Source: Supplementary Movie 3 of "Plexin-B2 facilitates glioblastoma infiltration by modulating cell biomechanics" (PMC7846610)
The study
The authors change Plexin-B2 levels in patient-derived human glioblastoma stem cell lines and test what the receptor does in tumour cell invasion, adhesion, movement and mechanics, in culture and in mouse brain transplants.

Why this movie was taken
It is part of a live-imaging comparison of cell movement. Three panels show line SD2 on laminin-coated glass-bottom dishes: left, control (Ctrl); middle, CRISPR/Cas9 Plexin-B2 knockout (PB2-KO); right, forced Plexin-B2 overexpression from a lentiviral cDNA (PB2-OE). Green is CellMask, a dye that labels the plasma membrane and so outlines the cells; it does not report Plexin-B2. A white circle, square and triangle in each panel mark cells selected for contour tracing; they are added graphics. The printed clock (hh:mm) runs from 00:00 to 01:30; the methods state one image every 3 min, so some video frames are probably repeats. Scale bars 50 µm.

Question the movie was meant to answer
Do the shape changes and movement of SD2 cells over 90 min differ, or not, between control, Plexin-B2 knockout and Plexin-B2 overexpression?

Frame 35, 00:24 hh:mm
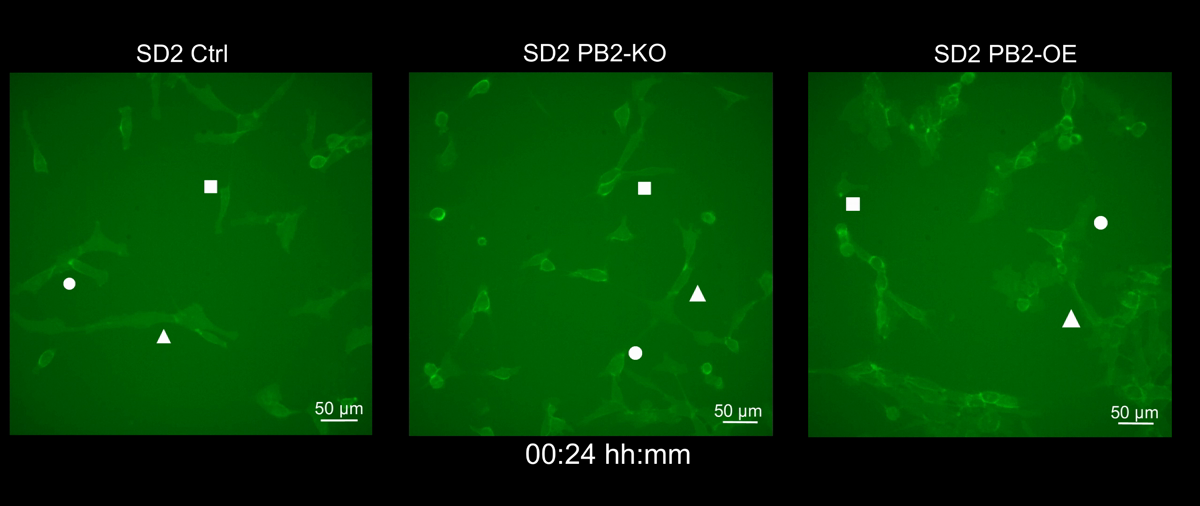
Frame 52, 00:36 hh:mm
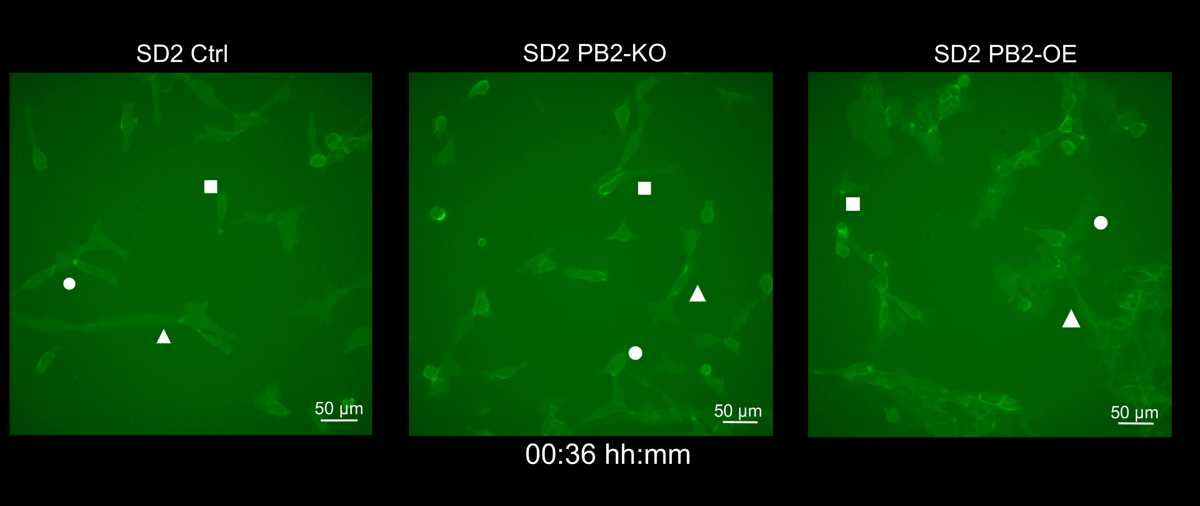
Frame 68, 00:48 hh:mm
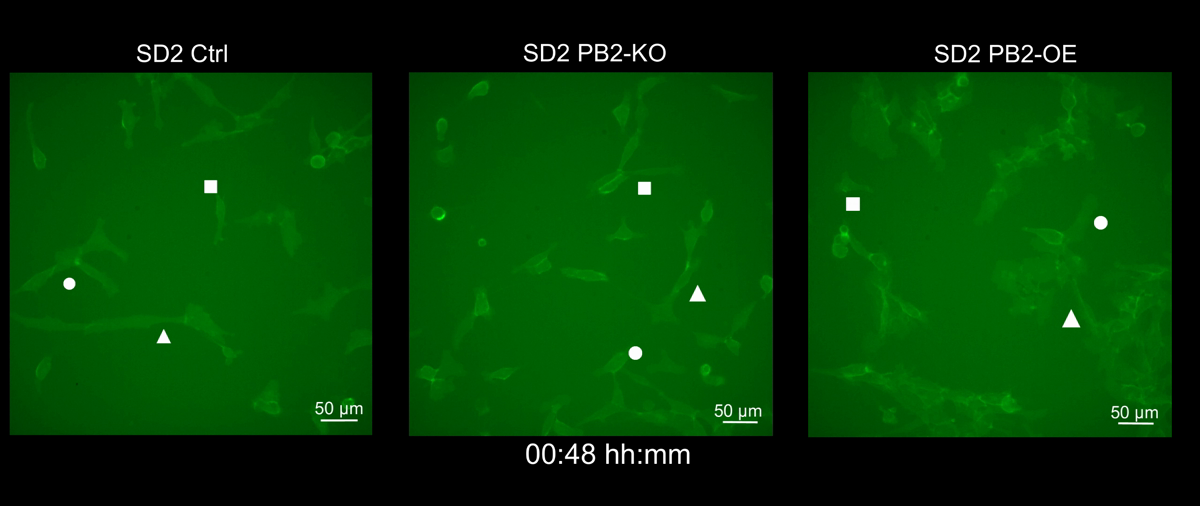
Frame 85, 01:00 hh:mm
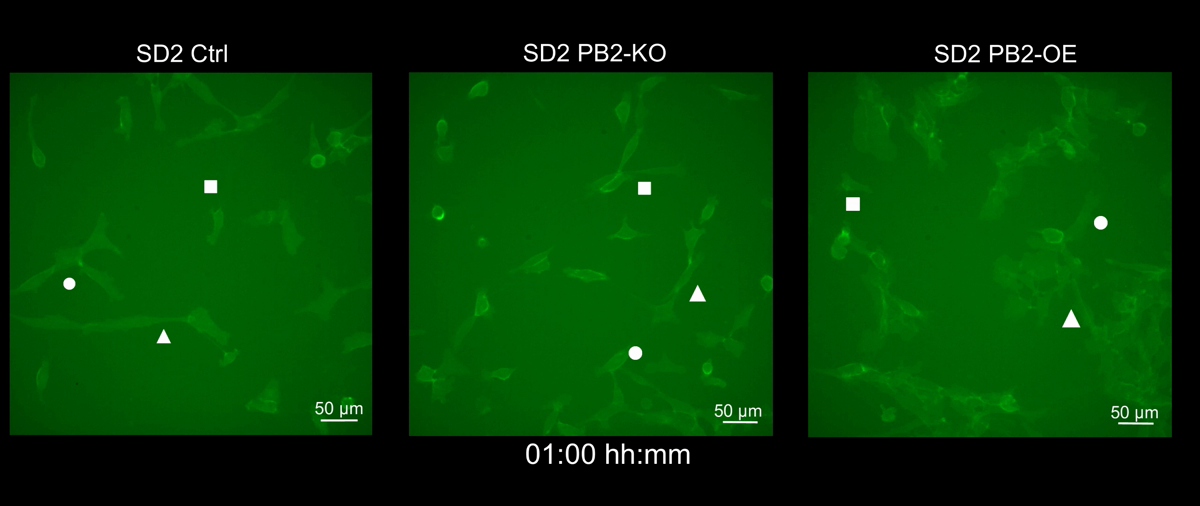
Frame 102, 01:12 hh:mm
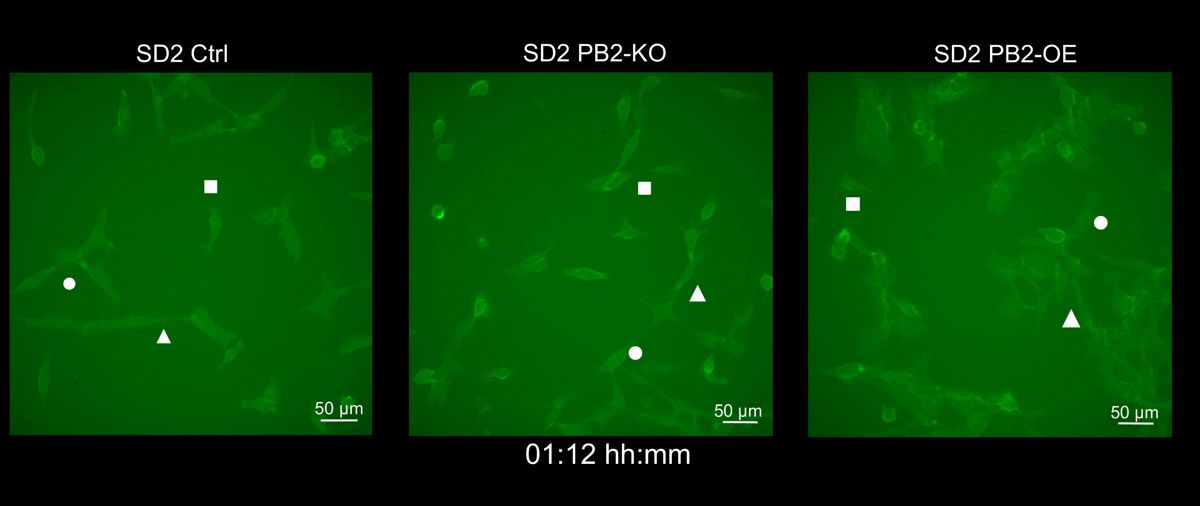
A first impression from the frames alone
A membrane ring forms beside a vertex where several cell borders converge. Frames: as the rounded cells here flatten (about 00:18 to 00:36), their rims give way to one or two intense membrane spots from which several fine lines fan out, like cells meeting at a shared point. The spots persist to about 01:03. A ring roughly 15 µm across (rough reading from the scale bar) then appears right beside them and lasts to 01:30 with no division and no travel. The notes read this as a flattened cell rounding up. Inference: it could also be a cell squeezed upward by its neighbours, a mitotic cell paused before division, a large vacuole or engulfed cell, or a small lumen opening at a rosette-like vertex. Neural-lineage cells are known to form rosettes with actomyosin-rich centres. Whether high Plexin-B2 favours such vertices is a guess.

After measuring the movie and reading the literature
A flattened tumour cell probably rounds up again
In one glioblastoma cluster overexpressing Plexin-B2, the ring that appears after an hour sits where a rounded cell had flattened earlier, so it is most likely that one cell contracting again rather than a new cavity or rosette centre.

The deciding test, a nuclear stain or z-stack of this ring, does not exist in the files tried. What follows concerns one ring in one overexpressing cluster.

The reader saw a real ring but misread its history. At about x 920, y 127 a membrane ring closes at 60 to 69 min and stays to 90 min without dividing or travelling. A ring of similar size stood there during the first 12 min. A second detector gives the same fall and return (20.4, then about 1, then 8 to 10). Two faint walls move outward from about 20 min and back at 60 to 69 min. The simplest reading is one cell that was round, spread, and contracted again, at about 65%.

The two bright spots differ. The left one remains from the first cell's rim and becomes part of the second ring's wall. The right one marks where rounded cells already touched at the start; fine borders fan from it, and it is still bright at 90 min. The ring does not open at this contact: they move apart, from about 9 to 20 px. A lumen at a rosette-like vertex should do the opposite.

Several results go against my reading. Wall tracking is poor at 36 to 60 min. The cluster's footprint hardly shrinks, and a patch chosen to show retraction did not. A flat control cell of line SD3 carries a bright loop without having rounded, so a fold, ruffle or overlying cell is possible. The field also loses sharpness.

Nothing ties the event to Plexin-B2. Of 14 ring sites in this panel, 2 lost and regained ring contrast, against 0 of 2 in control and 1 of 6, briefly, in knockout; the numbers are too small to compare. One control cell goes from elongated to round (aspect 3.36 to 1.02); one knockout cell appears to by eye, but its measurement failed after 18 min. The SD3 movie shows no full sequence.

The paper uses this movie for locomotion, traces three other cells, and in the passages read does not mention this event. Its dispersion assay shows less cohesion with overexpression. Rounding of interphase HeLa cells with retraction fibres is published, as is Plexin-B2's effect on contractility in stem cells. Cause, cell-cycle state and mechanism here are untested. It is an ordinary event, worth a nuclear stain but not a new claim.

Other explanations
Engulfed or overlying cell: about 11%. For: ring inside a flat footprint that persists, inner dot. Against: no separate cell is seen arriving; a rounded cell held this place earlier.

Dorsal ruffle or fold, macropinocytic cup or large vacuole: about 9%. For: shrinking bright ring; a loop in a flat SD3 control cell. Against: stays closed over 20 min in place, at the site of the earlier body.

Mitotic rounding: about 6%. Against: no division within about 25 min of closure; a late division cannot be excluded. Untested: no chromosomes seen.

Lumen at a rosette-like vertex: about 3%. Against: not centred on the contact point, separates from it, and begins as a wide outline that shrinks. Untested: junction markers.

Focus or display: about 4%. OE sharpness falls (LoG sd 1.36 to 0.99) and detected rounded bodies fall from 14 to 3, so field-wide flattening may be exaggerated; one ring returning amid flat neighbours is not explained. Registration gave zero shift, but fixed markers and dust dominate it.

Other: about 2%.

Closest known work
Nearest, PMC10165398 (opened in passages): interphase HeLa cells round up after partial loss of adhesion, driven by actomyosin and ROCK, leaving retraction fibres. Same: rounding with a stalk, no division seen. Differs: there triggered by Accutase or drugs; here no added trigger, cause unknown. Left as new: only that one SD2 OE cell appears to round again after spreading in a cluster.
PMC8517024 (opened in passages): Plexin-B2 overexpression raises contractility and stiffness in human stem cells; integrin-beta1 blockade rounds cells and OE cells bleb. Same receptor and dye; differs in cell type and induced rounding. No match for rosettes or lumen.
Not opened, abstracts only: PMC7593581 (neural progenitor rosettes), PMC5481797 (circular dorsal ruffles), PMC5505699 (mitotic entosis).

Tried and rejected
1. First ring detector missed the late target ring, a visible positive control; its zeros are discarded. A check gave no output. The later version recovers the target, and is used for rough counts only.
2. Hoechst field matching: no match.
3. Rounding in other panels measured by aspect ratio. Control cell: 3.36 at 0 to 1.08 at 72 and 1.02 at 90 min, area 302 to 212 px, supported. Knockout cell: 2.1 to 1.06 at 18 min, then the threshold followed only its bright cap (area 43-52 px, aspect about 2), so the test failed after 18 min and lasting rounding there is by eye only.
4. Second candidate pair at x 1065-1080, y 145: a blebby body later with compact rims, no fan of lines; not the reported site.
5. Upper-left sheet patch: no useful change.

